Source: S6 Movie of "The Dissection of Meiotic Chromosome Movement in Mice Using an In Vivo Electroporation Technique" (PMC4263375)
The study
The authors electroporate DNA into the testes of living mice so that spermatocytes make GFP-tagged proteins, then film the isolated cells to study how telomeres, chromosomes and nuclei behave at different sub-stages of meiotic prophase I.

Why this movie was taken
It is the example of a wild-type spermatocyte the authors assign to the bouquet stage, from a 17-day-old male, with no drug stated. GFP-TRF1 marks telomeres (spots) and GFP-SCP3 marks chromosome axes (threads); both are green. Hoechst 33342 marks DNA (blue), and its most intense patches are pericentromeric heterochromatin. Cells were imaged about 24 h after electroporation, at 33°C, on dishes coated with Cell-Tak to stop whole cells turning. Single panel, one nucleus, 8 frames, 30 s apart; the caption says 4 min in total. Stacks of 7-12 planes 1 µm apart were acquired; whether frames are projections is not stated. No clock or scale bar is visible.

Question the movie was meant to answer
How are the telomeres and heterochromatin arranged in this nucleus, and how do they, and the nucleus as a whole, behave over time?

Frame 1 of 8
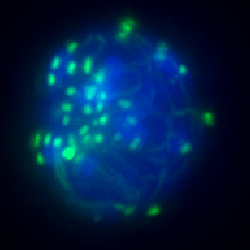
This is a mouse spermatocyte in meiotic prophase I, when homologous chromosomes must find and align with each other. From other work, telomeres attach to the inner nuclear envelope and connect through SUN1–KASH5 bridges to cytoplasmic dynein, so microtubule-based pulling can drag chromosome ends along the envelope. In the bouquet, ends gather on one side, usually facing the centrosome, which probably helps homologues meet. With the cell body held down, the series asks whether ends move individually, together, or with the whole nucleus.

Here the telomeres are strongly polarized: most GFP-TRF1 spots crowd one side of the nucleus, while fewer than ten or so lie scattered around the rest of its edge. The cluster is a loose patch of mostly separate ends, not a tight knot. Roughly 35–40 spots are distinguishable, against 80 ends in 40 chromosomes, so many ends are probably paired or unresolved. Faint GFP-SCP3 axes arc from the cluster across the nucleus, so chromosomes span it. Mouse centromeres lie near one chromosome end, and the brightest heterochromatin does sit among clustered telomeres, although smaller patches lie elsewhere. Some spots are elongated, perhaps neighbouring ends or movement during acquisition; one frame cannot show motion.

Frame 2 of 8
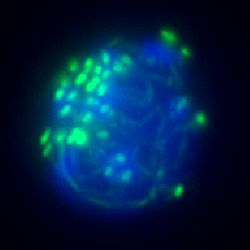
The nucleus is already turning, and the bouquet rearranges while it rides along. Most pericentromeric heterochromatin patches swing counterclockwise together by roughly 10–20° in 30 s, including the cap opposite the bouquet and the patches among the clustered telomeres. A far-side patch with its end may go further, about 40° if correctly matched. The crowded side still keeps its place, because this turn is small beside the width of the cluster.

The turn is not flat. A heterochromatin patch over the nuclear face travels about a fifth of a nuclear diameter with three GFP-TRF1 ends in nearly the same triangle. A point so near the centre could not go that far by in-plane turning, so the nucleus also rolls or this group slides along the envelope. Its ends and pericentromeric DNA move as one unit.

Other ends depart from the turn. The brightest TRF1 body shifts against it and enlarges as neighbouring spots vanish beside it, so ends have probably converged, though overlap in depth could look the same. The paired ends at the cluster's outer edge barely move, and the upper ends draw closer. Such unevenness fits separate dynein pulls added to a shared turn, but the motors are not labelled and many single ends cannot be matched.

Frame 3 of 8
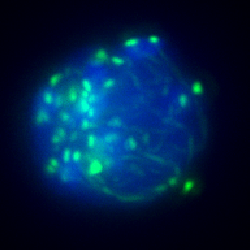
The nucleus keeps turning counterclockwise, more slowly, and carries the bouquet with it. Most heterochromatin patches swing by about 10° around its centre: the cap, the patches among the clustered telomeres and the one below them. The cap's two telomeres go slightly further, about 15°, and one far-side end advances by a similar amount. Dynein pulling on many linked ends could turn the nucleus inside its anchored cell, but the cytoplasm is unlabelled, so some whole-cell movement remains possible. The whole nucleus also shifts sideways a little.

Rotation is not the whole story. The far-side end on heterochromatin barely turns, and the lowest outlying end goes only about 7°. The heterochromatin over the nuclear face moves back toward the centre, probably the same patch, so any roll in depth has reversed. The nucleus meanwhile looks rounder and shorter.

The bouquet loosens into a gappier patch, with several ends lined up beside bright heterochromatin. The brightest body is smaller and rounder. If it is the same one, it has swung far more than the DNA around it; its earlier enlargement was probably a brief encounter or overlap, not stable fusion.

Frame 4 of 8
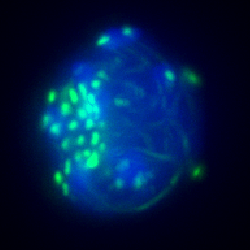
The nucleus keeps turning counterclockwise, faster again, while the bouquet tightens, so shared rotation and rearrangement among the telomeres happen together. The heterochromatin cap and its two telomeres swing about 20° further round, and the patches among the clustered ends by about 10–15°. The far side is uneven: the end sitting on heterochromatin goes about 25° with its patch, whereas its neighbour and the lowest outlier go less than 10°. The brightest GFP-TRF1 body, if it is the same one, hardly moves, so it is no guide to the rotation.

Within the bouquet, ends pack more densely beside bright heterochromatin. Two ends that lay between the bouquet and the cap are gone from there, leaving a gap; they have probably joined the cluster. Last frame's loosening was therefore temporary. The heterochromatin over the nuclear face shifts back away from the centre by about a fifth of a nuclear diameter, again with three ends in the triangle they formed at 0:30. It is probably the same group, so rolling or sliding in depth has reversed once more.

The cap now protrudes and the nucleus looks taller and narrower. Telomere pulling may be deforming the envelope, although rolling of an uneven nucleus could look similar.

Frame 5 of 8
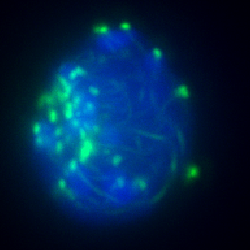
The shared rotation nearly stops, while pulling on individual telomeres probably reshapes the nucleus. Most heterochromatin patches now turn by less than 10°, and the best overall turn is only a few degrees. The whole nucleus instead shifts sideways by about 5% of its diameter. The cap does not advance; its two GFP-TRF1 ends shift outward to its tip, with DNA trailing beneath and the nucleus longer and tapering toward them. Telomeres leading heterochromatin fits forces transmitted through the envelope better than a bulge pushed from within, although rolling that brings the cap into profile could produce the same view.

The far-side ends no longer travel together: one, with its heterochromatin, moves about 10–15° toward the cap, while another and the lowest outlier stay nearly still once the nucleus's own shift is allowed for. The heterochromatin over the face moves nearer the lower rim. One rigid in-plane turn cannot explain this.

The bouquet persists but reorganizes. Its upper ends crowd into a merged band nearer the nuclear edge, while the lower ends thin out; this frame is less sharp, which could by itself blur neighbours together. The brightest body elongates and shifts toward the upper group, possibly a renewed brief encounter or overlap between ends.

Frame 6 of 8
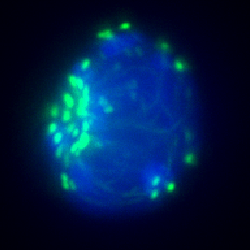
The nucleus has stopped turning as a unit, but individual telomeres outside the bouquet keep moving while the bouquet holds its side and compacts. The heterochromatin patches now turn in different directions and their average is near zero. One far-side end runs about 20° counterclockwise toward the cap, closing on the end ahead of it, while the lowest outlier hardly advances. A basal heterochromatin patch, probably the one that had been moving over the nuclear face, reaches the rim after about 20° of the same turn, with two TRF1 spots on it and a third beside it. Yet the cap's ends turn by only a few degrees and the lower patch beside the bouquet goes the other way. The ends probably slide along the envelope at different rates, with dynein pulling a likely cause.

Within the bouquet, ends form a sharply bounded patch with a nearly continuous row along its inner side. Last frame's merged upper band resolves into distinct ends, so it was probably overlap or blur rather than fusion. The brightest body stays elongated but tilts. Both edges of the nucleus shift back by about 6% of its diameter, so this is the whole nucleus moving, not an indentation at the bouquet. A faint SCP3 axis still crosses toward the far side, so the chromosomes remain extended.

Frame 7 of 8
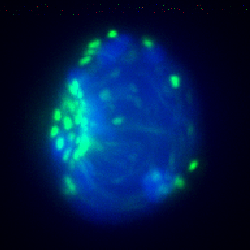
A slight counterclockwise turn resumes and now includes the bouquet, although the telomeres still do not move as one rigid set. Most heterochromatin patches turn by about 5°, including those in the bouquet, and the nearer far-side patch goes about 10° with its end. The cap's GFP-TRF1 ends swing about 8° while the heterochromatin beneath them moves only about 2°, so the ends run ahead of their DNA. The outlier below the bouquet shifts the same way by perhaps 5°. By contrast, the next far-side end slips slightly clockwise and another lower down stays nearly still, if matched correctly. An end beside the basal heterochromatin travels counterclockwise toward the lower one, so two ends draw closer. This mixture fits a weak whole-nucleus turn plus separate pulling along the envelope.

The cap's ends string out into a row leading toward the bouquet; one was probably the end already in the gap between them. The nucleus still tapers toward the cap about as narrowly as before, so the deformation, if that is what it is, has lasted. Two dim ends over the nuclear face appear to separate, but a change in depth could have swapped which ends are visible.

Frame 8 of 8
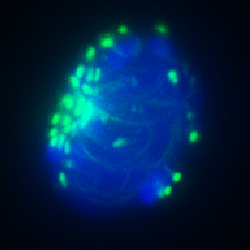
The nucleus stops its counterclockwise turn and may rock back slightly, but its telomeres no longer agree on a direction. The cap's TRF1 ends and heterochromatin move about 5° clockwise, as does the outlier below the bouquet, and the basal heterochromatin about 8°. The DNA as a whole turns back by only 2–6°, too little to call a clear reversal. Back-and-forth turning has been described as wiggling in pachytene spermatocytes in cultured tubules (PMC6096571).

On the far side the likeliest match runs the other way. If ends keep their order and brightness, the bright lower end and the dim one ahead of it both slide counterclockwise, the bright one by about 15–20°, leaving three ends behind with the basal heterochromatin. That separates ends that were close at 3:00 and fits sliding along the envelope. A dim end over the nuclear face also moves by over a tenth of a nuclear diameter.

The bouquet gathers further. The lower heterochromatin patch beside it moves up against its outer patch, by about 14% of a nuclear diameter, without the outlying end nearby. The bright inner row collects into one body beside the main heterochromatin, which itself hardly moves, while the upper ends spread into separate spots and narrow the gap to the cap. Long SCP3 axes still arc from the cluster, so the bouquet keeps its polarity while its members rearrange.

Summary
In this prophase I spermatocyte, telomeres lie around the nuclear edge, with SCP3 axes running between them. In other work, SUN1–KASH5 bridges couple telomeres to dynein on microtubules (PMC10071310), so pulling from the cytoplasm can move chromosomes and help homologues meet. None of these parts is labelled here.

At 0:00 most TRF1 spots form a loose patch on one side, with a minority elsewhere. From 0:00 to 1:30 the nucleus turns counterclockwise, with most heterochromatin patches, axes and landmark ends sharing about 40° in total (roughly 15°, 10° and 15° per interval), though unequally. One patch over the nuclear face moves back and forth with three telomeres, so there is movement in depth too. By 1:30 the nucleus tapers toward a heterochromatin cap tipped by telomeres. From 1:30 to 2:30 the shared turn almost stops while outlying ends move separately and the whole nucleus shifts sideways and back. A slight turn of about 5° follows by 3:00, then at most a slight turn back by 3:30. Bouquet polarity persists throughout as its members rearrange. Its later narrowness may partly reflect the patch rolling from the nuclear face into profile. Eight frames span 3.5 min, slightly less than the caption's 4 min.

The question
Partly answered. The arrangement is clear: telomeres stay clustered on one side in every frame, with the brightest heterochromatin among or beside them. The clustering is incomplete, because ends and heterochromatin patches also persist outside it in every frame; a fixed-cell study also saw only a partial bouquet, in few zygotene mouse spermatocytes (PMC9818220).

The behaviour is less certain. Frames 1–4 support a sustained shared turn, frames 4–6 unequal movement of telomeres with little shared turn, and frames 6–8 small turns in both directions. Heterochromatin often travels with nearby ends. In one nocodazole-treated nucleus from the same study (S10), the DNA jittered back and forth by up to about 15° with no comparable net turn. That fits a microtubule-dependent turn but is a single noisier cell. Thirty-second gaps make many matches uncertain, uncertain depth hides rolling, and without a cytoplasmic marker whole-cell movement cannot be excluded. The movie does not identify the motor.

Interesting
1. The nucleus tapers toward a telomere-tipped heterochromatin cap (frames 4–7), and this pole is broader in frame 8, when another patch has come up beside it. Telomere pulling may deform the envelope. Confidence is moderate, because rolling could mimic this. Fast volumetric imaging with a lamin or envelope marker, with and without microtubule depolymerization, would test it.

2. Some heterochromatin patches stay outside the bouquet with their own telomeres: the cap throughout, and a patch that probably moves from the nuclear face to the basal rim with three ends, which form a similar triangle in frames 1, 2 and 4. Centromeric ends of several chromosomes may move as linked groups that have not joined or have left the bouquet. Confidence is high that the patches exist and low on their cause. Centromere labelling and chromosome-specific probes on the same cell after filming could identify them.

3. The brightest TRF1 body enlarges, shrinks and elongates, and nearby ends merge and separate (frames 2–6). Brief encounters could let chromosomes sample partners, but overlap is an alternative. Confidence is low. Imaging every few seconds with finer depth sampling and a few tagged chromosome ends would distinguish them.

